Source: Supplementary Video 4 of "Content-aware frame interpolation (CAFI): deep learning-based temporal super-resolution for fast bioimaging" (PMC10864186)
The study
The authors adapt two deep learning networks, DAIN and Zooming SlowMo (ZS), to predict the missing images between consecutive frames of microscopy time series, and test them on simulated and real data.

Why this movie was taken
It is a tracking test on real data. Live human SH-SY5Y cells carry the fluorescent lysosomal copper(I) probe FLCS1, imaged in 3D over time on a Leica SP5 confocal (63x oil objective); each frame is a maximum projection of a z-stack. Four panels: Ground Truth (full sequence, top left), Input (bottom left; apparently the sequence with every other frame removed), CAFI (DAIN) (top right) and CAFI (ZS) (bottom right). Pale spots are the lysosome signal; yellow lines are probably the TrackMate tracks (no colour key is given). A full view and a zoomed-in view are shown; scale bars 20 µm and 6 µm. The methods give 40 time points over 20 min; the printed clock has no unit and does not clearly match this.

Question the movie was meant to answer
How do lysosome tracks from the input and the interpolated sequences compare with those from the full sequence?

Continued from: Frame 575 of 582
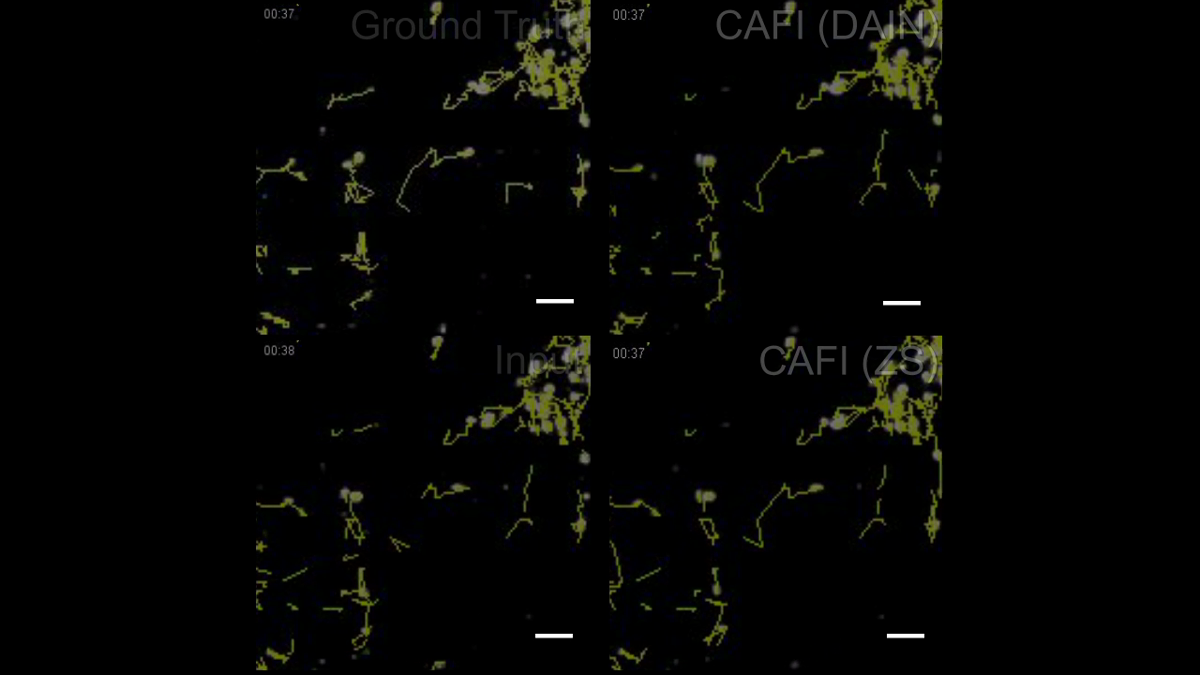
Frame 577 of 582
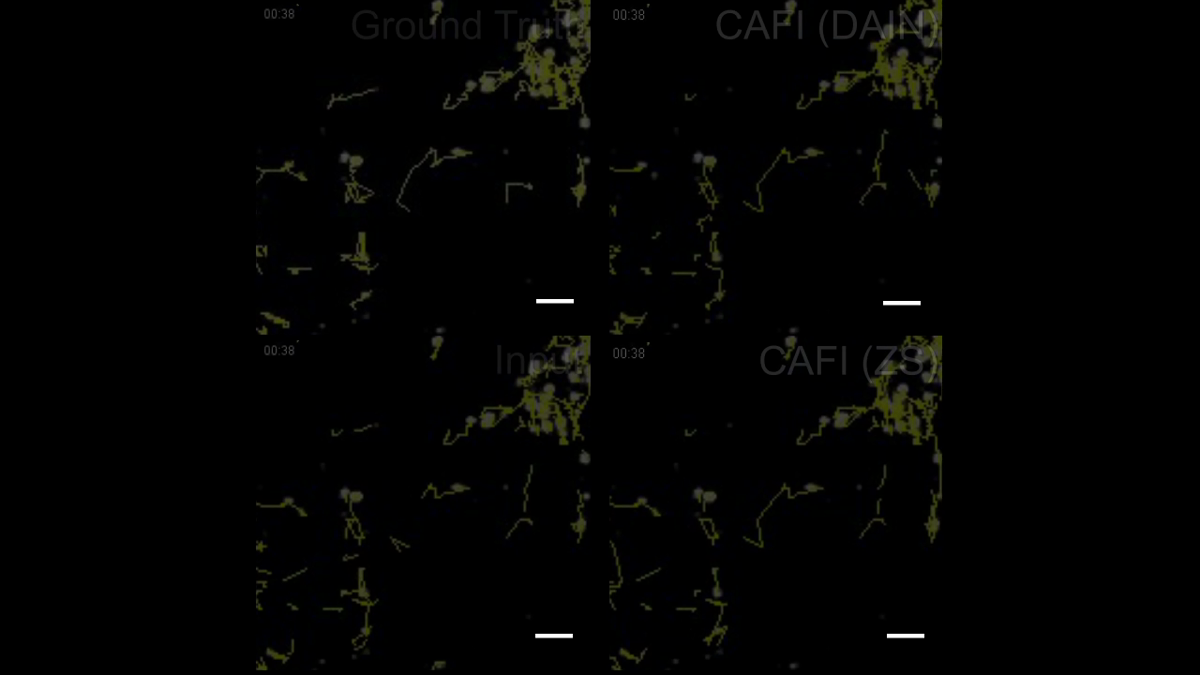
The tracked lysosome does not stay parked at the end of the bent path. Between 00:37 and 00:38 in Ground Truth, its bright body slips back roughly 1.5 µm along the same segment and becomes elongated. That small reversal fits a loose tether or brief opposing motor pulls, although motion during the z-stack could also stretch it.

The two crowded lysosomes in the row are now separate in Ground Truth, with centres almost 3 µm apart, confirming that they met without lasting fusion. Near the arrow's tail, the paired lysosomes shift about each other by 1–2 µm but remain close, as neighbours jostling or held together might. The dense cluster keeps its place.

All four panels agree at this real time point. DAIN and ZS had drawn the row pair merged at 00:37, as Ground Truth does, but the real 00:36 image they were given already showed the two touching, so this was an easy case. The dimming is still the video fade.

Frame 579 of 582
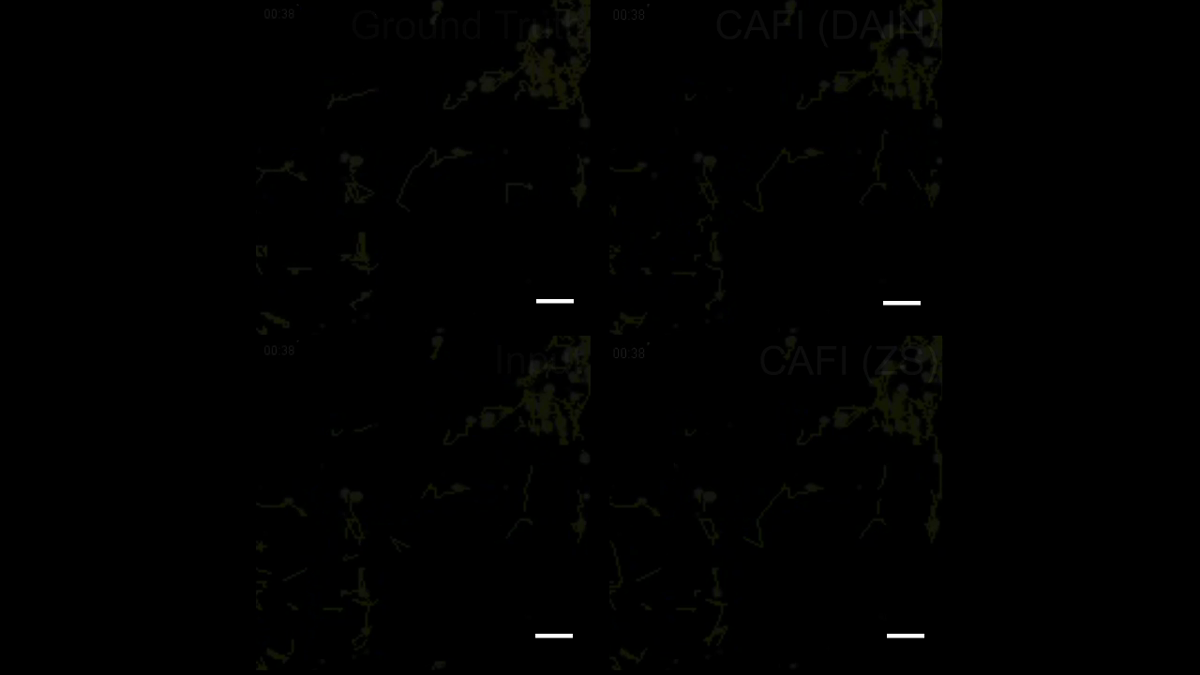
The lysosomes do not move in this interval. All four panels hold at 00:38, and the organelles, tracks and clock dim together, so this is still the video fade and FLCS1 reports no loss of lysosomal copper(I). The slipped-back lysosome on the bent path, the separated pair in the row and the touching pair near the arrow's tail all keep their positions, so whether the slip-back would have continued cannot be known.

The held tracks leave one open case below the dense cluster. Ground Truth draws only the short angled path there, whereas Input, DAIN and ZS draw a fork and a stretch rising toward the cluster. An inward move was real: a bright body went about 9 µm up to the cluster edge between 00:09 and 00:15, which the Ground Truth track leaves out. But the rising stretch in Input and DAIN starts at the upper lysosome of the early pair, which probably left on the fast run by 00:07, so it may join two different organelles. Because Input already draws it, interpolation did not create the disagreement, and agreement among these three is not independent evidence.

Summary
SH-SY5Y cells hold most lysosomes in dense clusters or in rings around a probable nucleus. FLCS1 makes them visible through copper(I), though its intensity also depends on how much probe accumulates [PMC8596571]. In the full view, these arrangements keep their places from 00:02 to 00:38 while a few outlying lysosomes travel. In other cells, dynein and kinesin carry lysosomes along microtubules; neither is labelled here.

In the first close-up, a large lysosomal body resolves into two lobes at 00:01. The smaller lobe moves toward the cluster and the larger one outward in bouts, pausing at a bend until 00:26, running until 00:31, then parking about 4 µm from a neighbour.

In the second, one lysosome probably leaves the edge of a cluster and crosses about 20 µm between 00:06 and 00:08. It then follows a bent path, covers about 8 µm by 00:12, slows, reaches the end near 00:36 and slips back by 00:38. At an assumed 30 s per clock step, averages were about 0.01–0.07 µm/s along the tracked paths and up to 0.4 µm/s in the fast run, which fits short motor runs among tethered or jostling organelles. The fades between sequences say nothing about copper.

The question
The movie answers this partly. Lysosomes making small steps are linked alike in all panels, but Input loses those shifting about 4 µm or more between its images. DAIN and ZS restore most of the outward run (frames 239, 365) and the bent path (414, 475). ZS even reaches the true resting place where Ground Truth, itself losing a step of about 3 µm, stops short (390); DAIN leaves a gap there and links the parked lysosome to its neighbours (392). They do not recover everything: the fast run is missing from both, since neither draws the lysosome seen at 00:07 (475), the arm into the cluster stays incomplete (239), the lone left lysosome's late move is not followed (390, 394), and some paths are shorter or may join different lysosomes (414, 579). In clusters the panels disagree and nobody can say which is right (396). Without counts or error scores, overall accuracy cannot be judged.

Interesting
First, the two lobes that part at 00:01 and move in opposite directions could be lysosome fission, or two overlapping lysosomes pulled apart by different motors. The separation is clear, but its cause is not. Faster 3D imaging with a membrane marker such as LAMP1 would show whether one membrane divides.

Second, lone lysosomes pause for minutes, run again, sometimes slip back (00:34–00:38) and probably at times cross many micrometres in one step (00:06–00:08). The stop-and-go movement is fairly certain and the mechanism is a guess: in other cells, tethering to the ER slows lysosomes [PMC8316374], and opposing motors alone can produce pauses and reversals [PMC10662051]. Labelled microtubules and ER, imaged every second or so, with dynein or kinesin inhibited, would test whether pauses fall at crossings or contacts.

Third, some cells ring their lysosomes around the presumed nucleus while others gather them to one side. This could reflect different cell states or positioning signals, since nutrients shift lysosome position in other cells [PMC9452499], or only viewing geometry, so confidence is low. Nuclear and centrosome labels, with altered nutrients or copper, would show whether the arrangement is real and regulated.

